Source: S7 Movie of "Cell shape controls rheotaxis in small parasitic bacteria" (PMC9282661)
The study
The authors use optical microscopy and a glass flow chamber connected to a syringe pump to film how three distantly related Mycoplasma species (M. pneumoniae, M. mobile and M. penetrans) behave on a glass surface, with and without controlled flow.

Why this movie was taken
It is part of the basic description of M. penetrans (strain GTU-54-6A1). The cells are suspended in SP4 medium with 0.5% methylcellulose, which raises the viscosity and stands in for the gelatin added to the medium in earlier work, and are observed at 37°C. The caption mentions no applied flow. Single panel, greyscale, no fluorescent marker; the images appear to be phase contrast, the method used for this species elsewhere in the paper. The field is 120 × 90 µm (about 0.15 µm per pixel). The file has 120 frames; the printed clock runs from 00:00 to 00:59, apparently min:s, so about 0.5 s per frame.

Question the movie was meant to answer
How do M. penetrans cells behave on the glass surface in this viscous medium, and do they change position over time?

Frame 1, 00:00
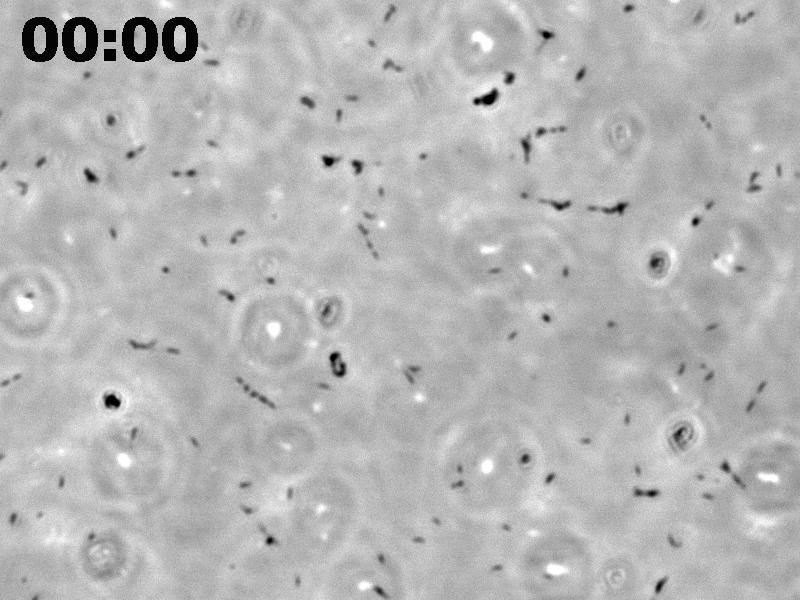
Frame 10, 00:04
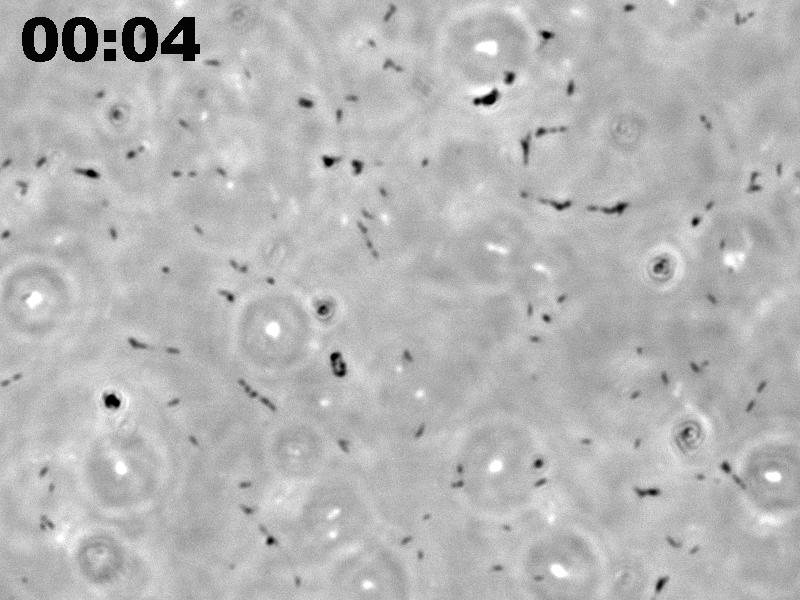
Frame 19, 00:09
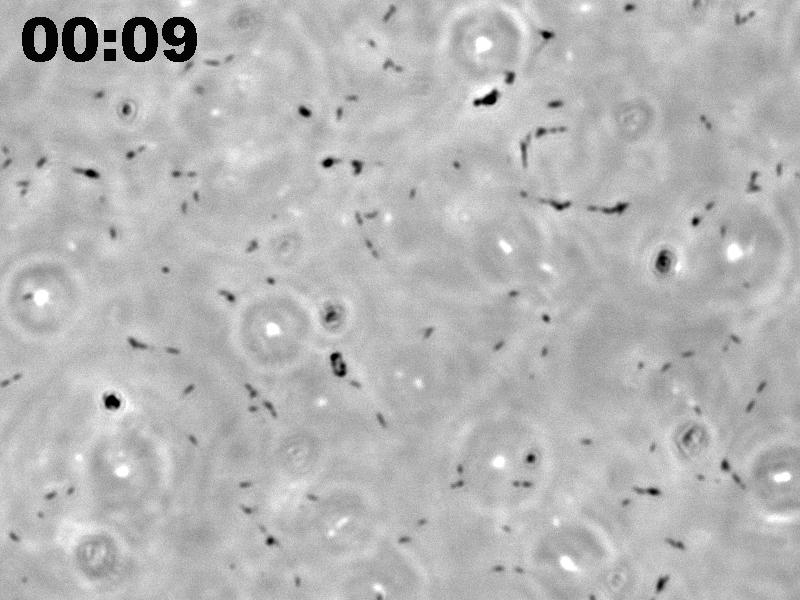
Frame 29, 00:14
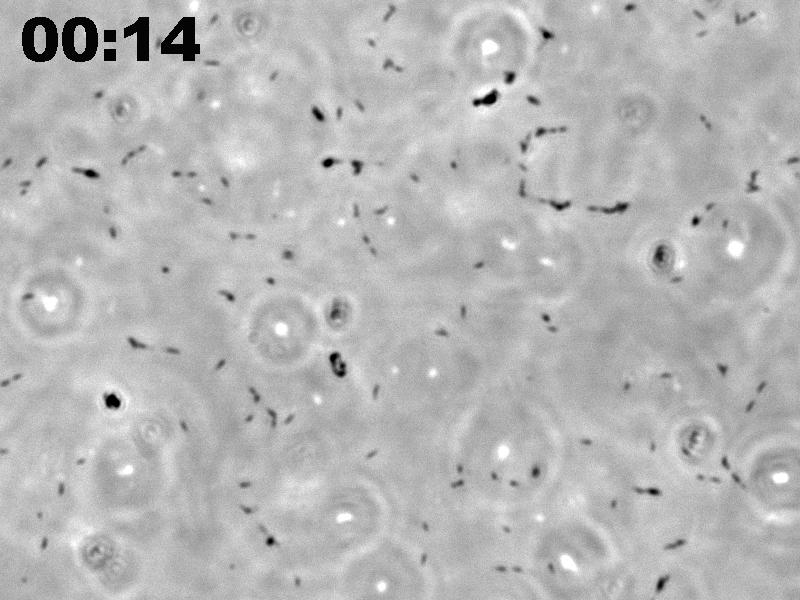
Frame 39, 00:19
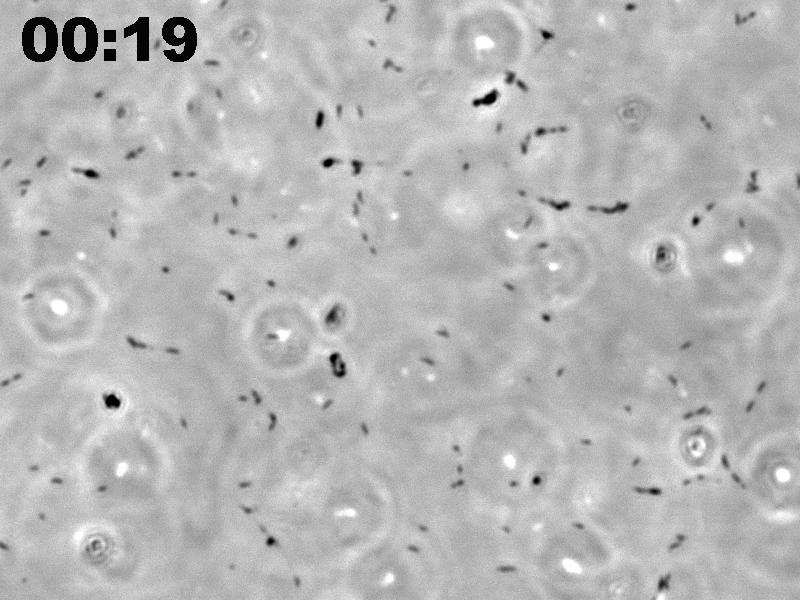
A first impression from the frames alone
Shared clockwise turning bias in gliding cells that lack flagella. Seen: free rods on unrelated headings bend their paths clockwise as imaged through the whole minute. The summary count gives 132 clockwise and 6 counterclockwise among 150 longer path segments, some from the same cells. Opposed neighbours turn the same way, and suspended bodies drift far more slowly, so flow or stage motion does not explain it. Known: wall-hugging flagellated bacteria circle because the body counter-rotates, but mycoplasma gliding has no flagella. Inference: the gliding machinery, terminal structure or body shape is itself chiral. The background does not predict a population-wide handedness.

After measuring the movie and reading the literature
Gliding Mycoplasma penetrans cells mostly circle clockwise on screen
In this one movie, 28 of 31 Mycoplasma penetrans cells gliding in the busiest frame curve clockwise on screen; the paper calls the paths only "curved", but one-sided turning was already reported for related gliding mycoplasmas.

Mycoplasma penetrans is a wall-less bacterium that glides on glass by a machine nobody has identified. In this one-minute film without applied flow, free rods draw loops, and a time-coloured projection shows whole circles. The first reader said nearly all turn clockwise as displayed. In this film that is right: in the busiest frame 28 of 31 tracked cells turn clockwise, and over the whole film 108 of 117 directed runs do, though runs from one cell repeat. The typical radius is about 4.6 µm at 1.9 µm/s.

What could not be tested comes first. There is no film of the opposite glass surface, no stated image orientation and no film without methylcellulose. The only other film of this species, S8, has ten seconds before flow, with streaking already visible, and gives 6 clockwise and 6 counterclockwise runs. So the bias is shown in one film and not replicated.

Within that film the obvious artefacts fail. Mirroring or reversing the film reverses the result. The turn is similar whichever way a cell heads and appears in every quadrant. Suspended bodies hardly drift and turn in both senses. The clockwise share varies with tracker settings, from 81% to 95%, but never disappears; crude unfiltered tracking gave 73%. Of the 15 longest tracks, 13 are always clockwise, one always counterclockwise and one mixed. Two counterclockwise tracks inspected by eye are real rods, perhaps the same cell.

Other species give a mixed picture. Before flow, M. pneumoniae (S1) and M. mobile (S6) lean clockwise more weakly; M. pneumoniae in 0.25% methylcellulose (S3) leans the other way, and in 0.5% (S4) shows no bias. The method can therefore see counterclockwise turning, but handedness cannot be compared across films whose mirroring is undocumented.

The best reading is that these gliding cells are chiral relative to the surface. That is inference from the pattern; whether motor, terminal structure or body shape is responsible is untested, and averaged cell images show no decisive bend.

The surprise is smaller than the first reader thought. The source calls M. penetrans paths merely "curved", but in its M. pneumoniae section cites an earlier report of a clockwise bias. Figures 1 and 5 add no M. penetrans handedness; S4 Fig was not available. An article titled "Gliding direction of Mycoplasma mobile" exists but I could not open it. Searches found no measurement for M. penetrans, within open papers only. This is a new case of a known kind.

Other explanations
1) Residual flow, drift or field rotation (about 3%): for, none measured in S7; against, equal bias at all headings and quadrants, suspended bodies nearly still; applied flow removes curvature in S1 and S6 rather than making circles.
2) Tracking or aliasing artefact (about 2%): for, steps of about 6 px among crossing tracks, and a share that varies from 81 to 95% with settings; against, mirrored and reversed controls, circles visible by eye, and the same kind of tracker finds many CCW paths in S1, S3 and S6.
3) Hydrodynamic wall effect of a rotating body, as in flagellated swimmers (about 5%): for, a wall and a viscous medium; against, cells glide attached and have no flagella (established knowledge; source text); roll about the long axis cannot be seen here.
4) Methylcellulose or medium creates or strengthens the bias (about 10%): for, not separable, since the species did not attach without it, and the M. pneumoniae sign differs between S1 and S3; against, M. pneumoniae in 0.5% methylcellulose shows no bias.
A shape bend shared by most cells of the culture is not excluded and falls within the best explanation.

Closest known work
Nearest opened: PMC9282661 (the source). It states, citing an earlier report, a clockwise bias of no-flow trajectories in its M. pneumoniae section: same phenomenon. New here: a count and radius for M. penetrans in one movie, a species the paper calls only "curved".
PMC4751794, Morio, Kasai & Miyata 2016, "Gliding direction of Mycoplasma mobile" (not opened, not returned by search; title seen in reference lists; probably the source's ref 29, which I did not see listed): from memory only, most M. mobile cells curve to one side; differs in species and machinery.
PMC6068192 (passages opened): tethered M. mobile ghosts rotate 56% CW/44% CCW; pivoting ghosts, almost no bias.
PMC4207318 (passage opened): M. gallisepticum gliding paths are mainly circles and bends; no handedness in the passage retrieved.
PMC12956854 (search abstract only): a cyanobacterial filament turns right while gliding; different organism.
PMC4923136 and PMC8498583 (passages opened): nothing on M. penetrans handedness in them.

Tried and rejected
Flow, drift and heading dependence (rejected). Speed-dependent curvature (none). Body bend from heading-aligned averages (inconclusive). Attached small bodies as the cause of reversed turning: the two inspected CCW tracks have one, but about 10% of CW runs also have a dark spot on either flank, so with one or two cells this is not a finding. S8 as a replicate (6/6; too short and not flow-free). Absolute handedness from the cross-movie comparison (fails because S1 and S3 disagree). The first reader's 132 v 6 is of the same order as my 108 v 9; the first reader's statement that the background does not predict handedness is wrong, since the source cites such a bias.

